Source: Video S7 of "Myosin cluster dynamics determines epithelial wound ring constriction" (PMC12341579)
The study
The authors grow monolayers of MDCK II dog kidney cells around PDMS micro-pillars 50 µm in diameter. Removing the pillars leaves round wounds bordered by an actomyosin cable. They film the wounds and test how myosin in the cable, tension and RhoA signalling relate to closure.

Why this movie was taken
It follows myosin and RhoA activity in the same wound ring after the cable was cut with a pulsed laser. The cells stably express a CFP/YFP RhoA FRET biosensor and MRLC-mCherry (myosin regulatory light chain). Left, greyscale: by its appearance the MRLC-mCherry channel, brighter where there is more myosin. Right: the ratiometric RhoA FRET map, colour scale 0 (black/blue) to 1 (red/white), warm colours taken as higher activity. Panels are not labelled. Confocal, one frame per minute; the clock (hh:mm:ss) runs from 00:00:00 to 00:27:00, although the caption says 37 min. The cut site and its exact time relative to the first frame are not marked. Scale bar 20 µm.

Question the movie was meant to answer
After the cable is cut, how do myosin and RhoA activity around the wound change, if at all, where, and with what relative timing?

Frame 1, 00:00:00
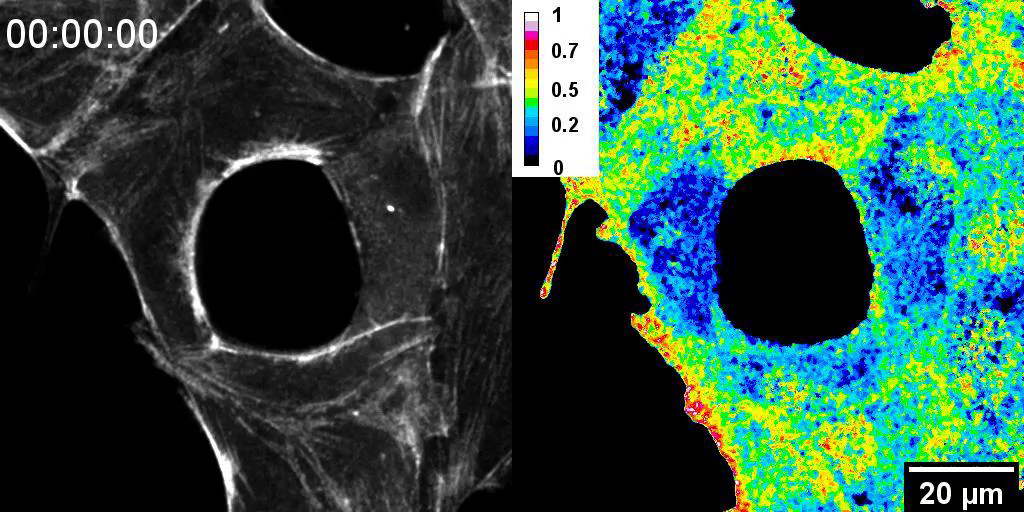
Epithelial cells close a wound like this partly by crawling and partly by tightening a shared actomyosin ring, whose segments are mechanically joined through cell–cell junctions. In other cells, active RhoA drives this contraction through ROCK, which promotes phosphorylation of myosin light chain, and through formins, which build actin. MRLC-mCherry reports where myosin accumulates, not how strongly it pulls; the FRET map reports RhoA activity. Cutting the cable tests whether lost tension changes RhoA first, myosin first, or neither.

The wound is open and smoothly rounded, about 30 by 36 µm, smaller than the 50 µm pillar, so it has probably partly closed already. Its myosin ring is uneven: thick along the cell facing the neighbouring gap and the cell beside the outer free edge, thinner along the opposite margin, where it runs into a bundle extending into the tissue, and faint along the remaining side. That faint side could be the cut segment, or simply a cell with less myosin or reporter.

RhoA activity differs mainly from cell to cell. It is raised at the wound edge of the cell facing the gap, where myosin is also rich, yet low in the myosin-rich cell beside the free edge. Myosin and RhoA therefore do not match everywhere at the start.

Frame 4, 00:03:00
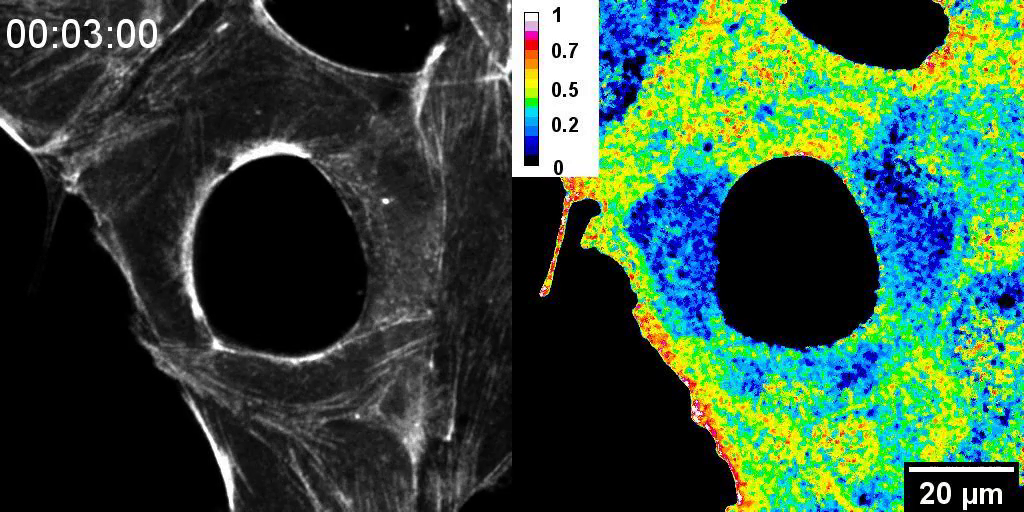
The ring is yielding on its weak side while its strong segment facing the gap tightens. The wound opens by about 1.5 µm across, mostly as the myosin-poor cell's margin bows outward, and that cell's thin edge line of MRLC breaks up into short, splayed fibres. The bundle running from this side into the tissue also dims slightly. This supports the faint side as the cut segment, though first recoil usually takes seconds, so this slow widening would be later relaxation under the pull of surrounding cells.

In the cell facing the gap, the myosin band becomes a shorter, slightly brighter arc, drawing its end back from the weak side, while the band beside the free edge holds steady. An unopposed cable segment could shorten and pack its existing myosin more densely, so new recruitment is not required.

RhoA activity keeps its broad cell-to-cell pattern, but it dips a little along the yielding rim of the myosin-poor cell as the edge myosin there is lost. The gap-facing rim barely changes, so this is not a global shift, and both losses occur together. The cut itself, lost tension or a thinning edge could explain the dip, which is only about one step of the colour scale.

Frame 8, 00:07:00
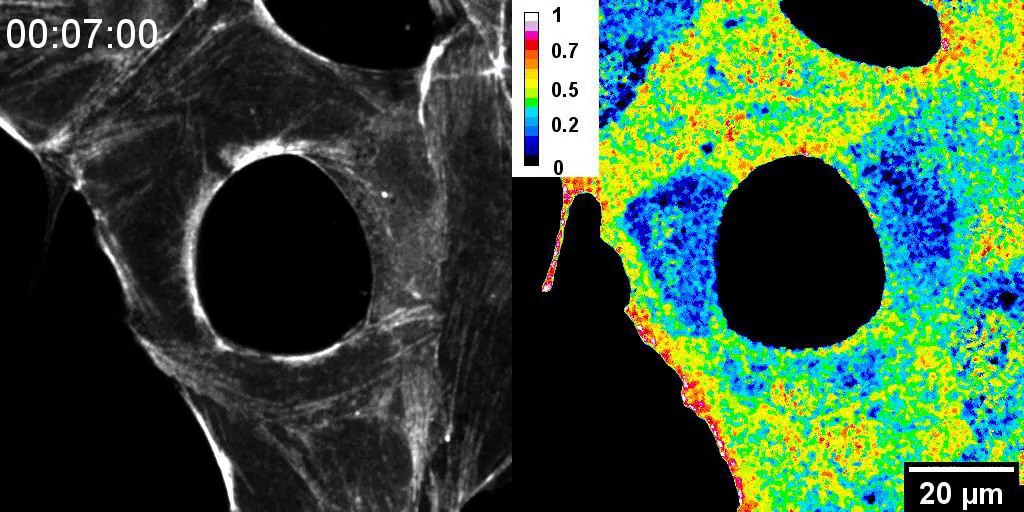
The ring's tight segment is now spreading, while contractile structures rebuild beside its weak side. In the cell facing the gap, the compact myosin arc frays away from the wound edge from about 5 minutes and loses peak intensity without losing total signal. Its end next to the cell beside the free edge lifts off, leaving a dark notch between the two bands by 5–7 minutes. Myosin is therefore probably being redistributed into neighbouring cortex and fibres as the cable splays, rather than lost. The band beside the free edge keeps its intensity.

The bundle running into the tissue, which had dimmed, thickens again from 5 minutes. MRLC rises diffusely in the myosin-poor cell, and broken streaks appear 4–5 µm behind its margin by 7 minutes. The bundle probably anchors the weak margin, which still bows outward by about 1 µm. The other margins hardly move, so the wound is still opening, by about 3% in area.

RhoA activity rises modestly along the rim opposite the cell facing the gap, while the rim of the myosin-poor cell stays near its low point. This rise accompanies rather than clearly precedes the myosin rearrangement, and ratios at a thin edge are noisy.

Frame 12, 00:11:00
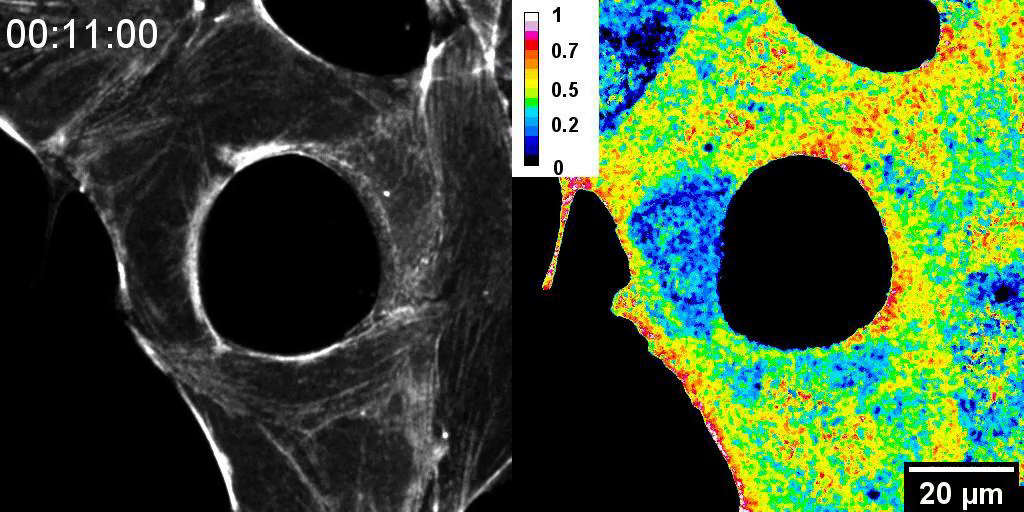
RhoA activity now rises locally in the myosin-poor cell, the first clear break in its cell-to-cell pattern. The low-activity patch in this cell shrinks by 8 minutes and is largely gone by 9, then activity climbs at the wound edge, strongest near the anchoring bundle at 10–11 minutes. It also rises at the adjoining rim of the cell facing the gap. The cell beside the free edge stays low, which argues against a purely global drift in the ratio.

Myosin in the same cell gathers over the same minutes from a haze into a speckled strand set back from the wound, about 4.5 µm behind the margin at 8–9 minutes and about 3 µm at 11, while the anchoring bundle loosens again. The outermost rim remains myosin-poor. The strand takes shape with the RhoA rise, not clearly after it, and its first streaks and the diffuse MRLC came earlier. This is consistent with RhoA promoting cable repair through ROCK and formins, but the order does not show it.

The margin still retracts by about 1.5 µm while the strand hardly moves, so the edge is drawing back onto a new contractile line. Stretch could itself be activating RhoA: in other cells, stretching raises myosin light chain phosphorylation through RhoA and ROCK (PMC4348516).

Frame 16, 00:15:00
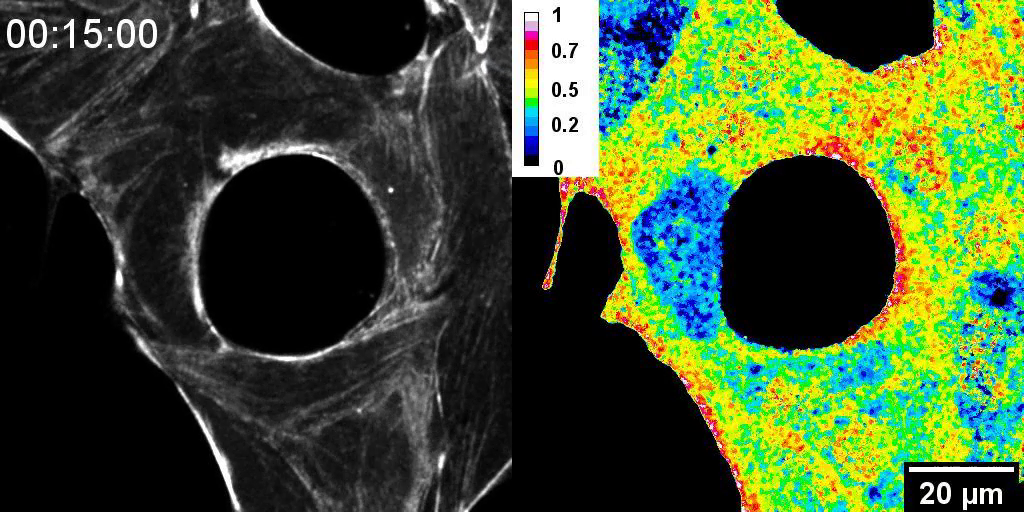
The myosin-poor cell is now signalling along its whole wound edge and assembling contractile structures behind it. High RhoA activity, first concentrated near the anchoring bundle, intensifies in the adjoining rim of the cell facing the gap at about 13 minutes, and by 15 minutes the two zones form a nearly continuous band along the weak side. The MRLC strand becomes a row of distinct foci at 12–14 minutes and a more continuous line by 15 minutes. It lies about 3 µm behind the margin at 12 minutes and 2 µm at 15. Parallel fibres emerge deeper in the cell, and the anchoring bundle fans into the tissue. RhoA activity approaches its plateau while edge myosin is still building, consistent with RhoA supporting cable rebuilding, probably through ROCK and formins, although the two rises overlap.

The weak margin retracts by only about 1 µm more, closing on the strand, and wound area levels off at its maximum at 14–15 minutes, about 17% above the start. Stretch-induced RhoA activation remains possible. The cell beside the free edge keeps low RhoA activity and most of its myosin band. Some edges of the neighbouring gap also brighten in RhoA ratio by 15 minutes, so part of the rim signal may be nonspecific thin-edge noise.

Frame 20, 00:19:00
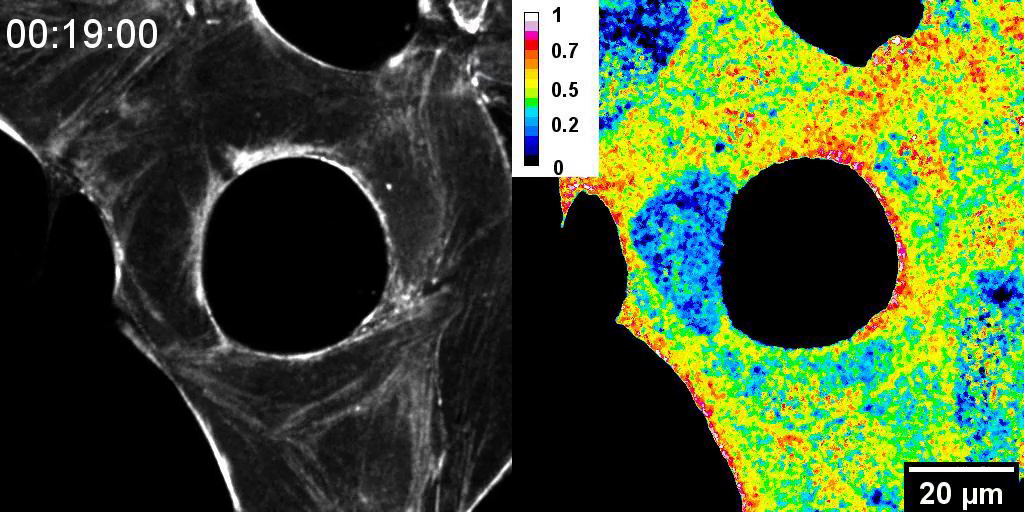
The weak side has nearly stopped yielding: the myosin-poor cell's margin retracts by less than 0.5 µm in these minutes, and the wound starts to close from about 16 minutes, losing 2% of its area. That loss comes mainly from the cell facing the gap, whose margin moves inward by about 0.5 µm. The retracting edge has met the MRLC strand, now only about 1.3 µm behind the margin, and the strand joins and brightens sharply from 17 minutes. Bright myosin foci gather by 18–19 minutes where the anchoring bundle meets the wound, while fibres deeper in the cell fade. Myosin is probably forming a cable that balances the pull of the tissue, although falling surrounding tension could also halt the opening.

RhoA activity stays high along this rim without a further clear rise, so stabilisation and the strongest myosin gain follow the RhoA increase by several minutes. Its persistence as outward movement slows suggests that fast ongoing stretching is not needed to maintain it. The cell beside the free edge keeps low RhoA activity and an unchanged myosin band, so the gain in myosin is local to the weak side.

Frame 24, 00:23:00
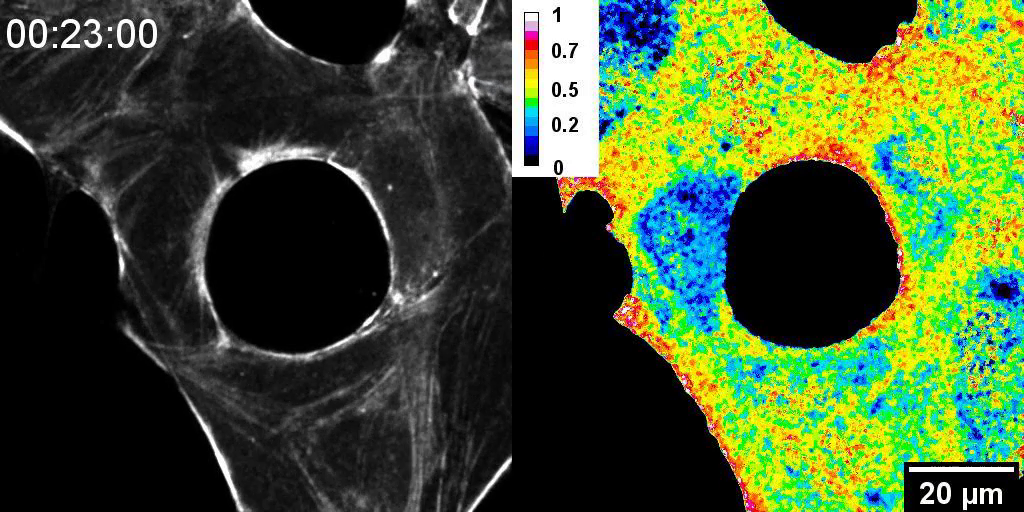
The repair signal on the weak side is subsiding while the cable it accompanied stays in place. In the myosin-poor cell, a low-RhoA patch returns behind the wound edge from about 21–22 minutes, and the high-activity rim thins, especially near the anchoring bundle. RhoA stays raised along the adjoining edge of the cell facing the gap.

MRLC nevertheless persists as a smoother, continuous edge strand, somewhat brighter than at 19 minutes, while fibres deeper in the cell fade and myosin at the wound corner, where the bundle enters, draws together into a compact cluster of foci. Myosin probably concentrates in the cable, though loss from the fibres need not mean transfer. An assembled cable may need less RhoA activity to persist than to form. In the cell beside the free edge, the compact band splays into short fibres directed away from the wound, losing peak intensity more than total myosin.

The wound closes slowly, losing about 4% of its area. The myosin-poor cell's margin holds still while the margin of the cell beside the free edge moves inward by about 1 µm, so the rebuilt side resists rather than leads closure. The RhoA decline weakens my suggestion that its activity persists without stretching: relief of stretch or negative feedback could explain it.

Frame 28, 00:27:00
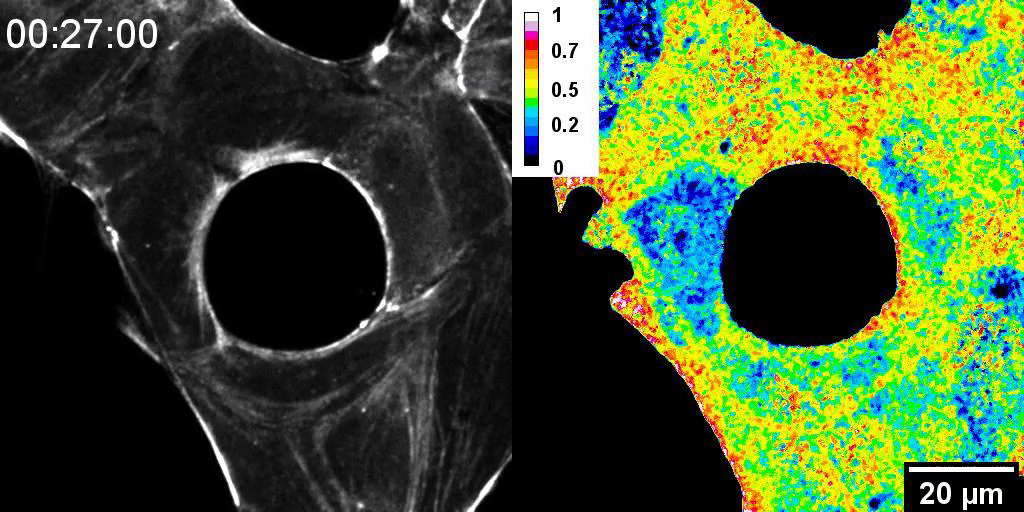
The wound continues to close slowly, while RhoA activity in the repaired cell drifts down a little further. The wound loses only about 1.5% of its area, shortening by roughly 0.7 µm between the cell facing the gap and the opposite margin while its width hardly changes. The formerly weak margin holds or moves inward by less than 0.5 µm, so the rebuilt strand probably bears load, though crawling or tissue pressure could contribute. MRLC stays continuous there and condenses into discrete foci around the corner where the anchoring bundle meets the wound. In the cell at the margin opposite the gap-facing cell, fibres behind the edge join into smoother arcs roughly parallel to the wound by 26–27 minutes, suggesting redistributed tension.

RhoA remains raised in parts of the rim but thins in the myosin-poor cell, whose low patch persists. The cell beside the free edge stays low and its myosin band remains splayed; a myosin-poor lobe swells at the outer free edge next to it from 24–25 minutes, probably a separate protrusion.

Overall, early myosin rearrangement and a slight RhoA dip at the weak edge come before a local RhoA rise. A strand forms behind the edge with that rise and strengthens for minutes after it, then RhoA declines. This order fits RhoA-supported repair but does not prove causation, and the unmarked cut leaves the absolute delay unknown.

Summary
Cells around this wound share an actomyosin ring joined through cell–cell junctions, so a weak segment yields to its neighbours and the surrounding tissue. The ring is uneven from the start, with little MRLC along one cell, the probable cut segment. That cell's margin moves outward by about 5 µm from 0 to 15 min, and wound area grows by about 17%. Myosin in the cell facing the gap compacts at 3 min and frays by 7 min, while the weak edge loses its thin myosin line and RhoA activity there dips slightly. RhoA activity then rises in the myosin-poor cell: its low patch is largely gone by 9 min, and a high rim is nearly continuous by 15 min. Over the same minutes MRLC gathers into a strand about 4.5 µm behind the margin (8–9 min). The margin retracts onto this nearly stationary strand, which becomes continuous and much brighter at 17–20 min. The wound starts closing slowly from about 16 min. RhoA activity falls from 20–22 min while the strand persists, and at 27 min the wound is still about 8% larger in area than at the start. Probably RhoA supported local cable rebuilding that restored force balance.

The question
Partly. Both signals change, mainly in the myosin-poor cell and the adjoining rim of the cell facing the gap. Early myosin rearrangement (0–7 min) comes before the large local RhoA rise (from 8 min), with a slight RhoA dip at the weak edge alongside it. The new strand appears with the RhoA rise rather than clearly after it. RhoA activity nears its plateau by about 13–16 min, but edge myosin keeps strengthening past 20 min, and RhoA declines (21–27 min) while edge myosin stays. Frames at 3, 9, 15, 19 and 27 min show this best. The cut site and time are unmarked, there is no uncut control for RhoA, and this is one wound. The cell facing the gap also drifts to higher ratios broadly, and thin edges are noisy. The order is therefore suggestive, and causation is untested.

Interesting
1. The cell beside the free edge keeps low RhoA activity throughout despite a thick myosin band. The band holds until about 20 min, then splays into short fibres with little loss of total myosin; the small overall dimming is no greater than in distant tissue, so it may be bleaching. Other kinases, such as MRCK or MLCK, may maintain its myosin, or its sensor may respond poorly. Pattern: confident; cause: uncertain. Test with selective inhibitors, phospho-MRLC staining and a RhoA activator.

2. RhoA activity rises through much of the myosin-poor cell, not only at its edge, then partly reverses. Stretch could trigger a transient cell-wide response limited by negative feedback, though altered cell thickness could contribute. Moderately confident. Test by stretching single cells, with a non-binding sensor as control and calcium imaging alongside.

3. The new cable in the myosin-poor cell forms several micrometres inside the cell, and the margin then retracts onto it (8–19 min), while the anchoring bundle dims, thickens and loosens before foci gather at the wound corner. Interior fibres and diffuse myosin may supply the new cable; focus changes could mimic some of this. Confident in the strand's position, speculative about transfer. Test with photoactivatable MRLC, vinculin imaging and cutting the bundle.

